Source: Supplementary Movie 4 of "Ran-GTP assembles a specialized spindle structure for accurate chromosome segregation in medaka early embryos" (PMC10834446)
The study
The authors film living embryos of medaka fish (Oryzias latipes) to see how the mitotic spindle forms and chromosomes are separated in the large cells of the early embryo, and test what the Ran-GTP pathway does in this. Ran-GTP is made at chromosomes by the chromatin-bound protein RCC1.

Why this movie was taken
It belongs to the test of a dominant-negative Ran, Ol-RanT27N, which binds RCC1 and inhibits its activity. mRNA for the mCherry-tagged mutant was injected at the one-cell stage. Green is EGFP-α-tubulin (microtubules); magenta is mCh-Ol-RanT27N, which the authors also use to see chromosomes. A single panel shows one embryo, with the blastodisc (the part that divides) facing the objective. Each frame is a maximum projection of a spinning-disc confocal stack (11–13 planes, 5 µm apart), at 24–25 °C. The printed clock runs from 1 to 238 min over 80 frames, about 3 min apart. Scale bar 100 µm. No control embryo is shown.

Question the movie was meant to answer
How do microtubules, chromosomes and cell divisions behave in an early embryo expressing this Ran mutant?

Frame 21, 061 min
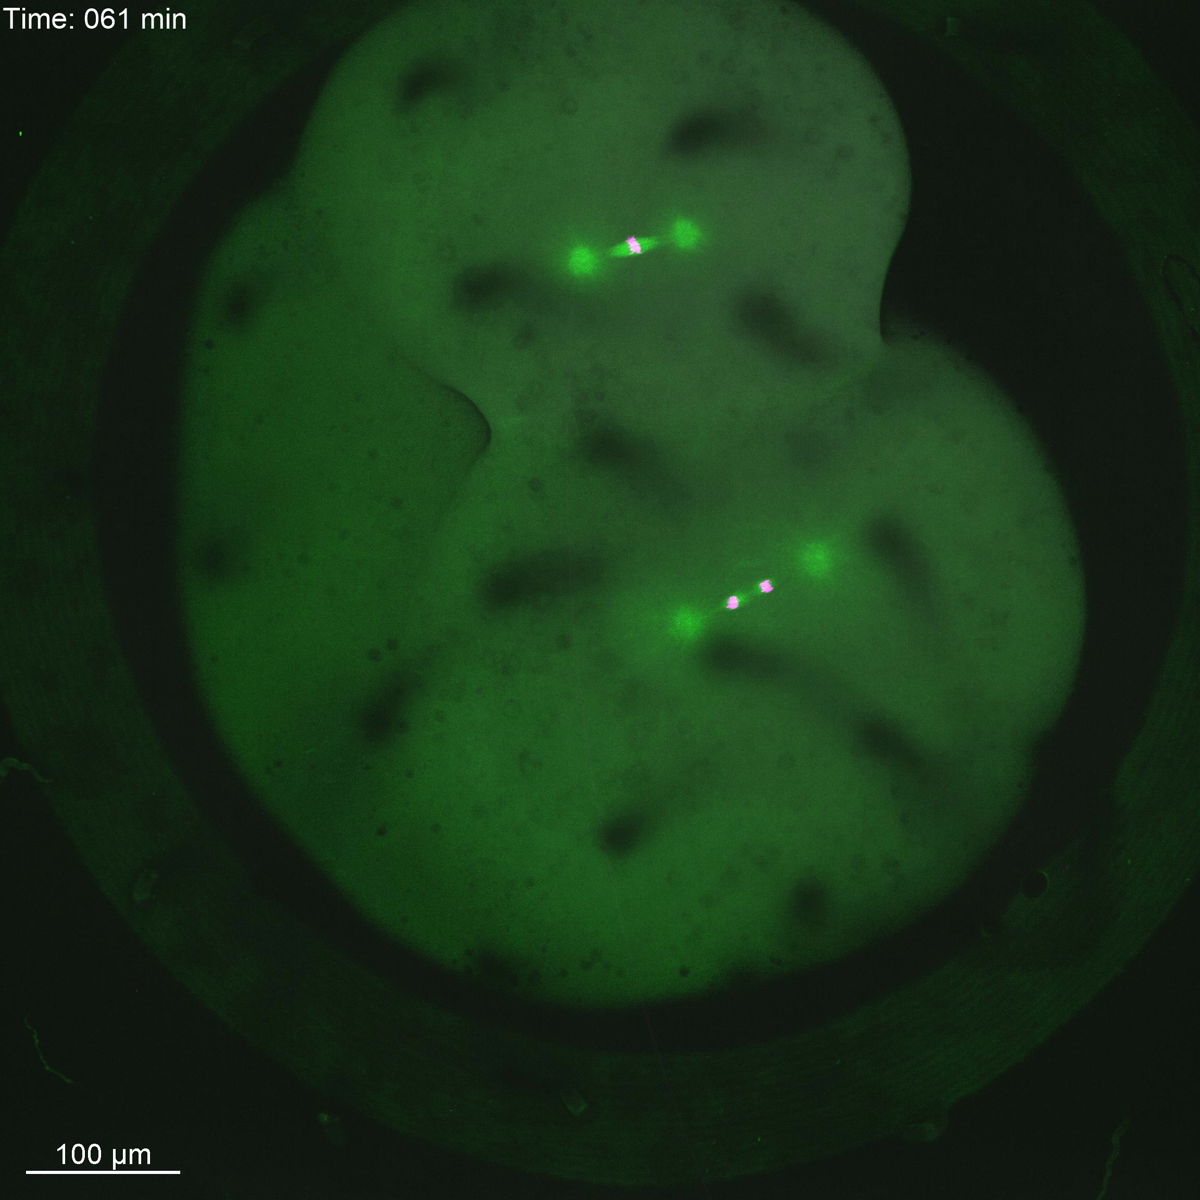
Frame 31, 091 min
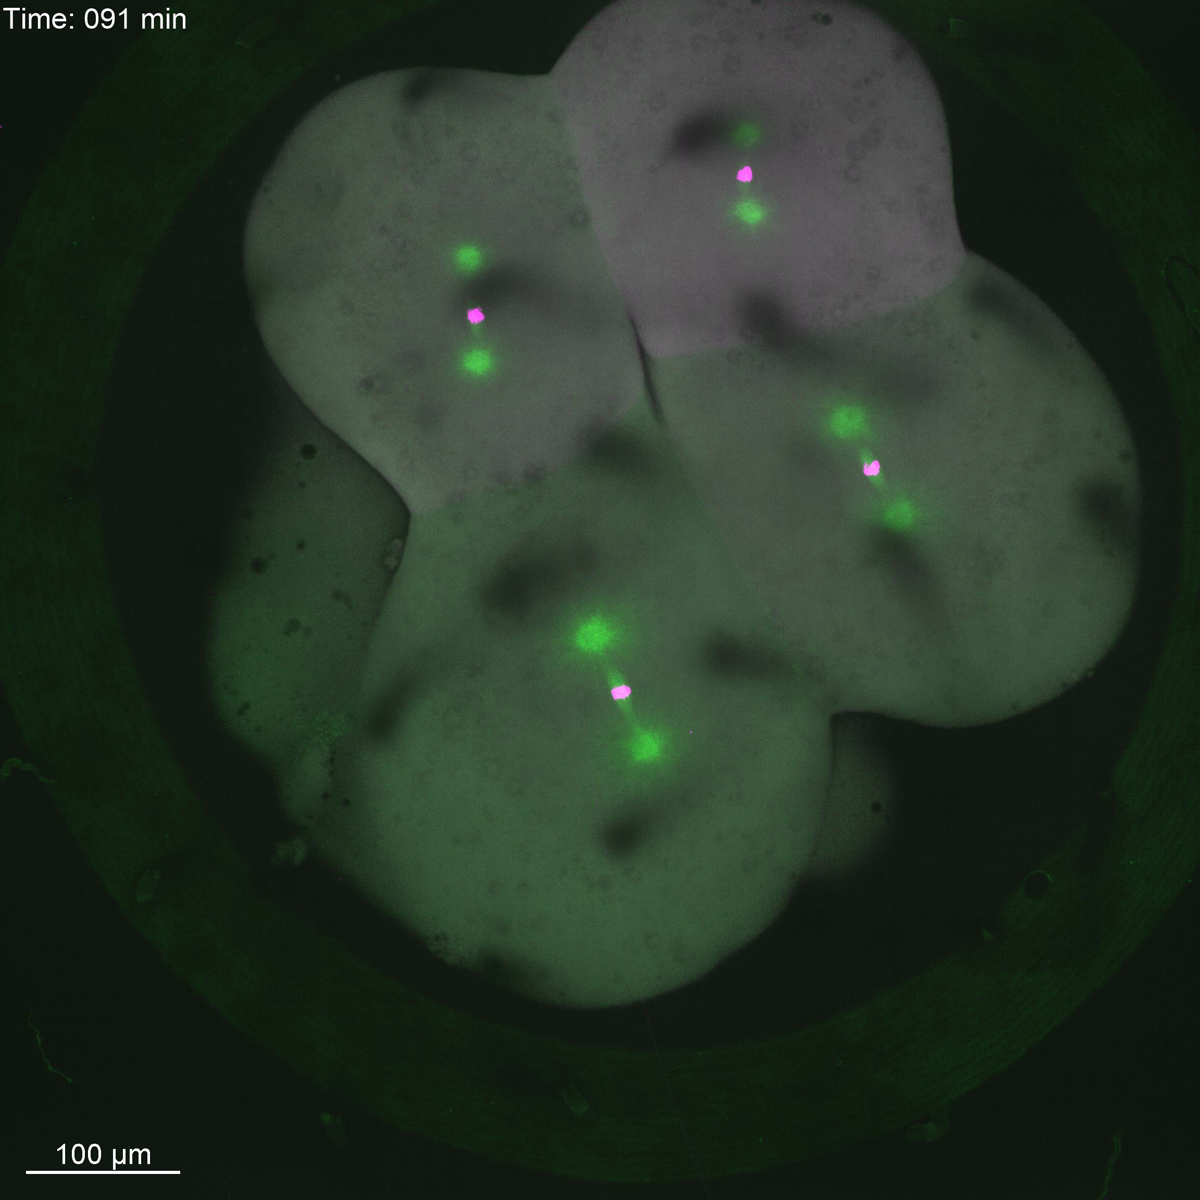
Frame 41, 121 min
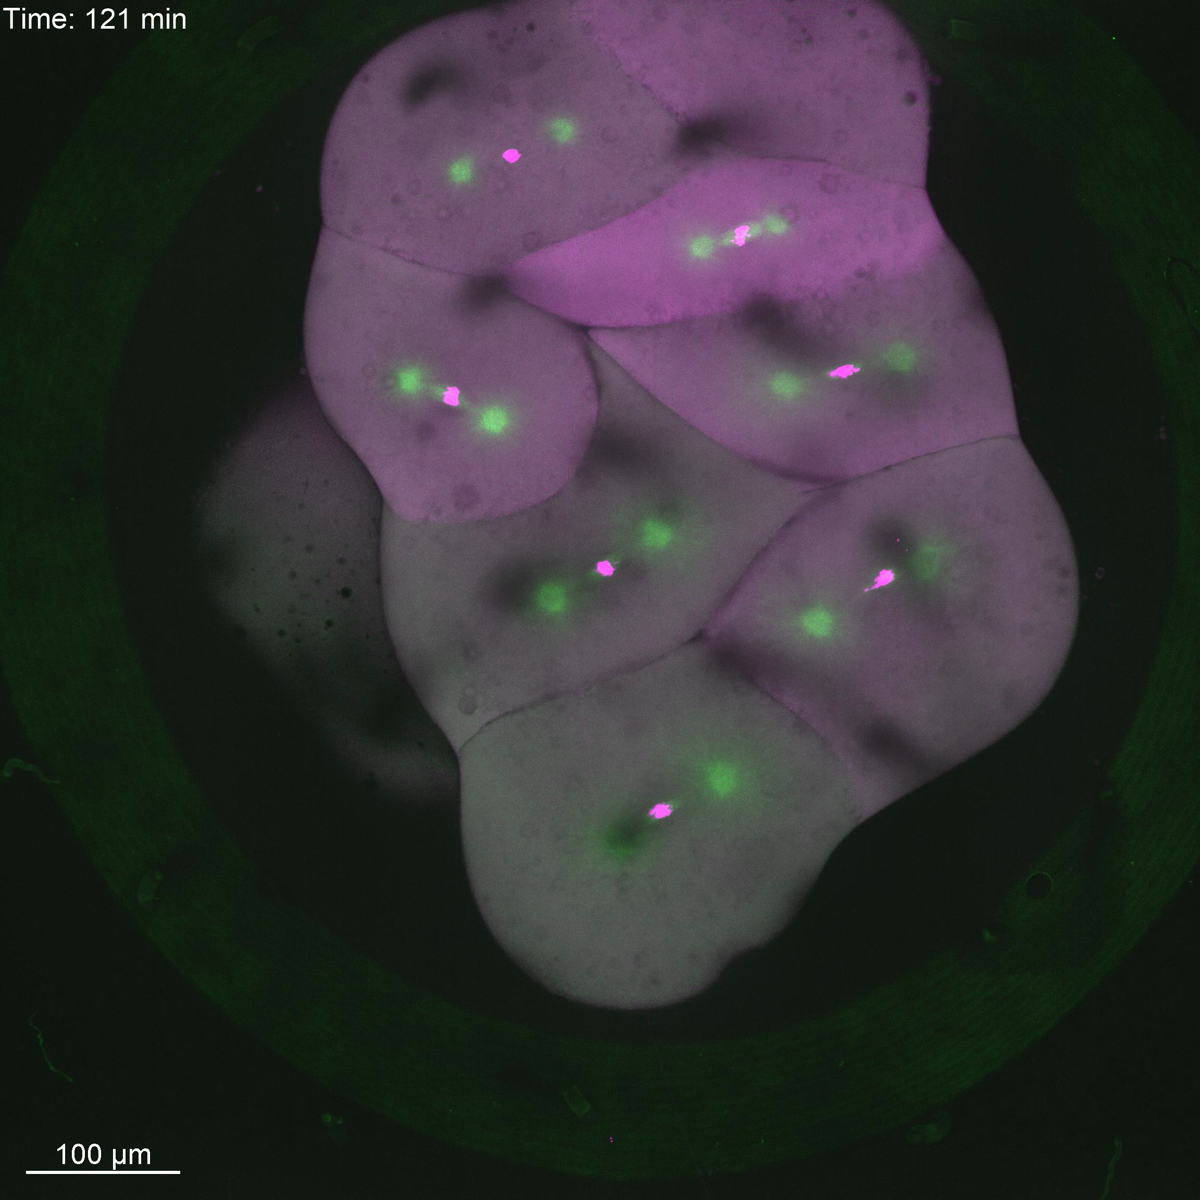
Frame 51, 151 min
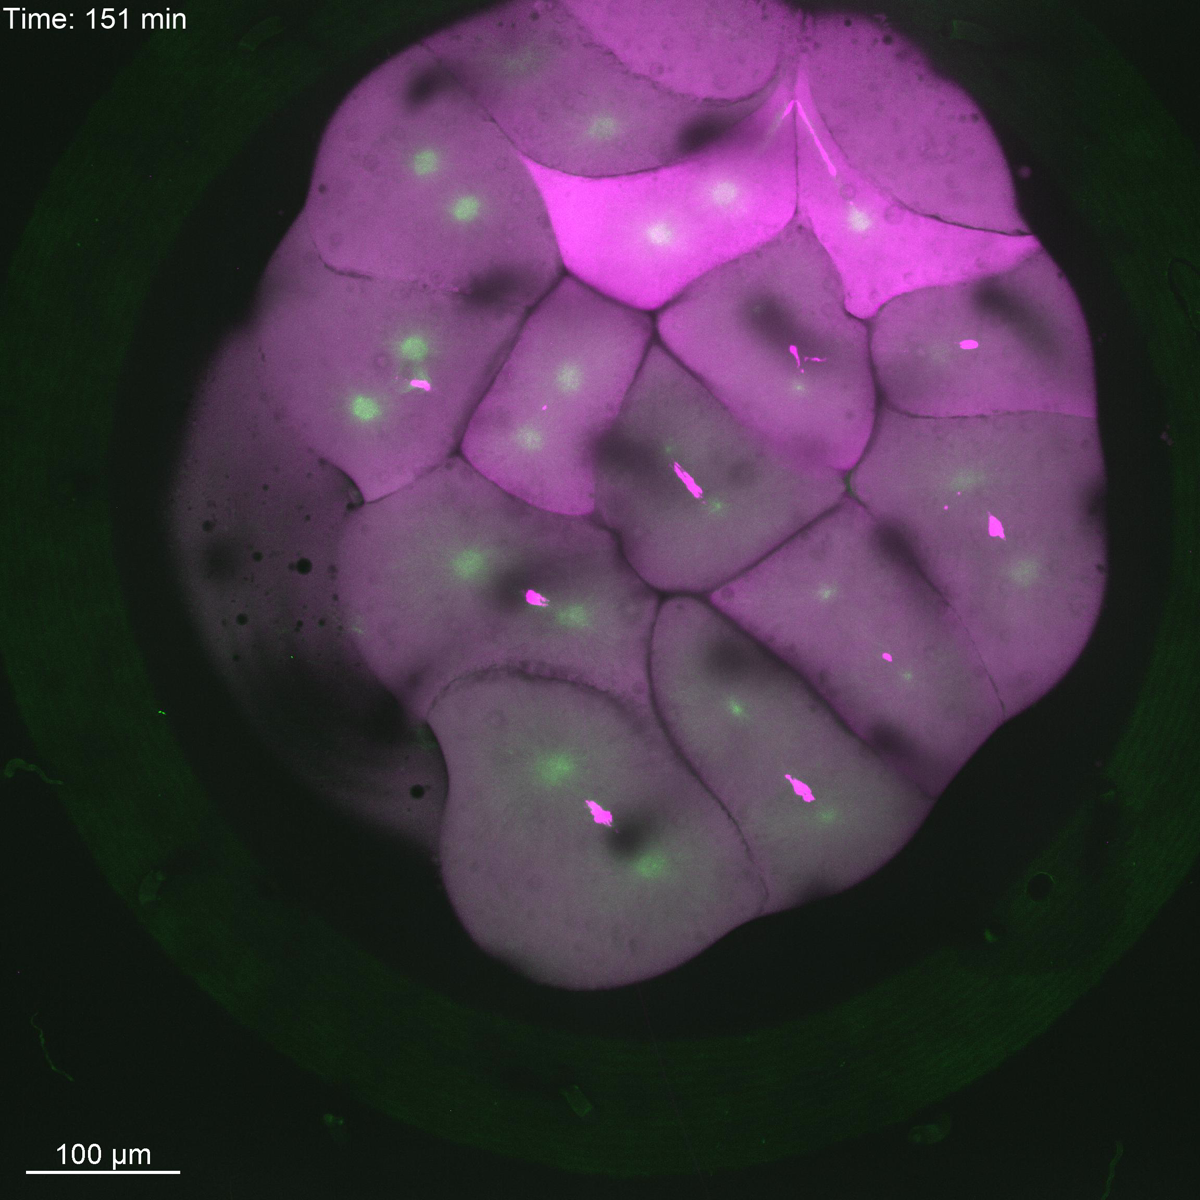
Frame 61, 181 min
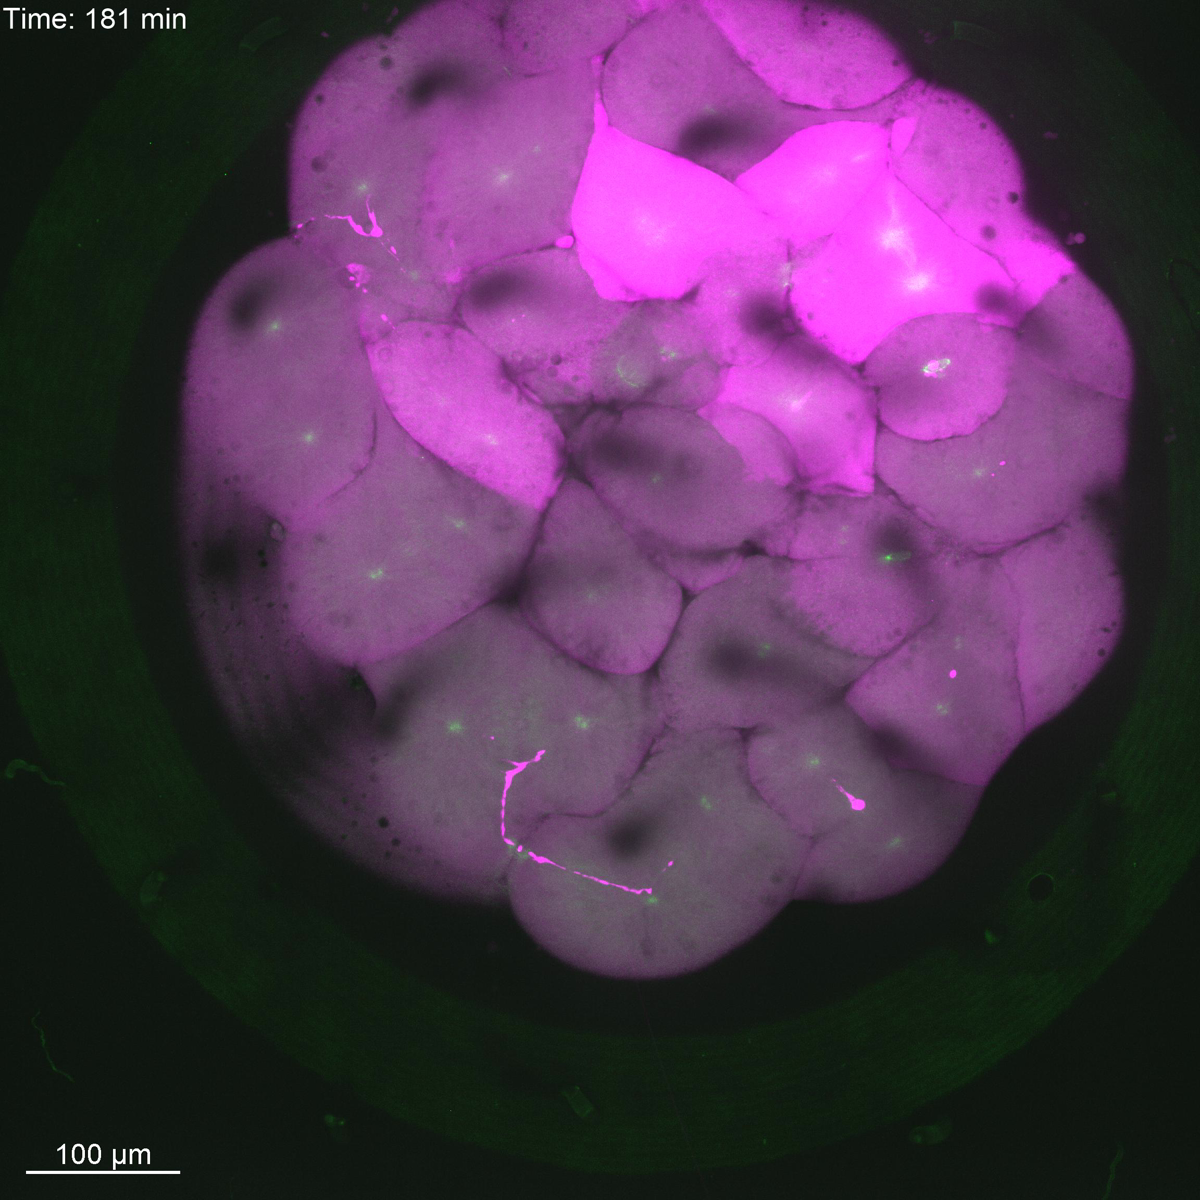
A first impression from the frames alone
Separated chromosome sets are drawn into long rods, which points to pulled, unresolved DNA more than to absent attachment. Seen: at 127 min many sister sets are rods tens of micrometres long, lying end to end on the spindle axis, with beads or threads between them near the new furrow. Known: unattached chromosomes usually stay as a mass or scatter, and attached kinetochores lead poleward while unresolved DNA trails. Inference: at least some kinetochores are attached and pulled by the weakened spindle, while sister DNA is entangled or incompletely replicated. This favours an interphase or import defect, or slow decatenation, over the poor attachment proposed in the notes. A spindle too sparse to move chromosome arms remains an alternative.

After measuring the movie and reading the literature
Stretched, bridged chromosomes in Ran-blocked medaka embryos
When Ran is blocked in early medaka embryos, chromosomes are drawn into long rods or bridges between the two poles; the paper already reports this as abnormal elongation and 'cut', and the movie cannot say whether tangled DNA or weak attachment is the cause.

The cause cannot be decided here: there is no kinetochore, replication or envelope marker, and frames are 3 min apart. The rods themselves are real.

In the division from eight to sixteen cells, all 7 measurable cells of this Ran-mutant embryo show stretched chromatin. At 127 min the middle cell holds two thin collinear rods, 40 and 50 um long. In the control, sister sets are 10-12 um in anaphase and at most 25 um just after, and 0 of 8 cells show a bridge.

The first description merges two outcomes. In 4 of 7 cells the chromatin separates, once very unequally, and is compact by frame 45 with small beads left; only 2 of these clearly show paired rods. In 3 of 7 it stays a nearly continuous bridge 86-93 um long, which the furrow bends or cuts. Those three have more mutant protein in the cytoplasm, without overlap (112-137 against 81-105), but this is one embryo, grouped after looking. I withdraw the rank correlation of a check, because two frame-44 crops were contaminated; rod extent against dose was not significant (p=0.052). An RCC1-degraded embryo with a histone marker shows stretched or bridged chromatin in 4 of 4 cells, so the shape is chromatin and follows loss of RCC1 activity.

Does it show pulled, entangled DNA? Stretched bridges imply tension on joined material. But kinetochores need not lead. In the separating cells the tips go from 13-32 um to 2-10 um from the centrosomes in one frame. In control, 5 of 5 matched poles show a like fall between frames 45 and 46, from 19-26 um to 7-8 um. The paper describes this normal sudden movement and links it to envelope reassembly. That the same step makes the rods is inference. Against it, control sisters are already apart beforehand, and one bridge end in the left cell goes back to 31.7 um. Compaction within 3-6 min in 4 of 7 cells argues against lasting entanglement there, not in the other three.

The paper already has the finding. It says chromosomes are abnormally elongated and cut, counts bridges (25/33) and reports dose dependence. Fig. 6e and Supplementary Fig. 6b appear to show cells of this movie at these frames. Reviewers asked about chromosome damage, and an aphidicolin experiment was removed. Cut and lagging phenotypes in an RCC1/condensin yeast mutant are published. What remains is an untested cause; kinetochores imaged at 10-20 s, with replication measured in the preceding interphase, would decide it.

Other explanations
1. First reader's view: attached kinetochores lead, under-replicated or catenated DNA trails (about 30% as main cause). For: straight bridges with both ends at poles in 2 of 3 bridging cells, threads and beads, abnormal nuclei before mitosis (Fig. 6d, 7i). Against: 4 of 7 cells end with compact sets within 3-6 min, so most DNA there is not lastingly joined; tips may be led by the normal movement. An aphidicolin experiment was removed in review; I could not see its result.
2. Weak spindle with poor or merotelic attachment (about 14% alone). For: depleted midplane microtubules and weaker nocodazole-stable ones (Fig. 6b-c, 8f-g). Against: chromatin narrows to a plate before anaphase, and simple non-attachment does not give taut bridges.
3. Altered chromosome compaction (about 5%): not testable here.
4. Artefact (below 1%): H2B shows the same shape.

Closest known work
PMC10834446 (source, opened): same movie, same phenotype; what is left is only an untested cause.
PMC5703609 (opened in passages), nearest other paper: pim1/RCC1 mutant of S. japonicus with hypercondensed chromatin; cut and lagging phenotypes scored in a pim1/condensin double mutant; cites missegregation in S. pombe pim1 as due to spindle defects. Same pathway and defect class; differs in organism and type of mitosis, no metre of stretched embryonic rods.
PMC4718638 (abstract opening only): bridges keep kinetochore attachment and rarely break; from fused chromosomes, not Ran.
PMC5820297 (abstract opening only): C. elegans embryo bridges from incomplete replication or recombination; not Ran.

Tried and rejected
Normal anaphase look: rejected (control sets at most 25 um, 0 of 8 bridged). Mutant-protein coating or frozen frames: rejected. Withdrawn by me: the rank correlation with middle-third fraction (contaminated crops) and two control points that lie in the midzone. Unusable: Movie 5 segmentation (picks up background, worst after frame 34) and the aster/midzone profile (misplaced poles). Literature searches found no direct precedent for Ran loss causing bridges by under-replication, but they match titles and abstracts only.

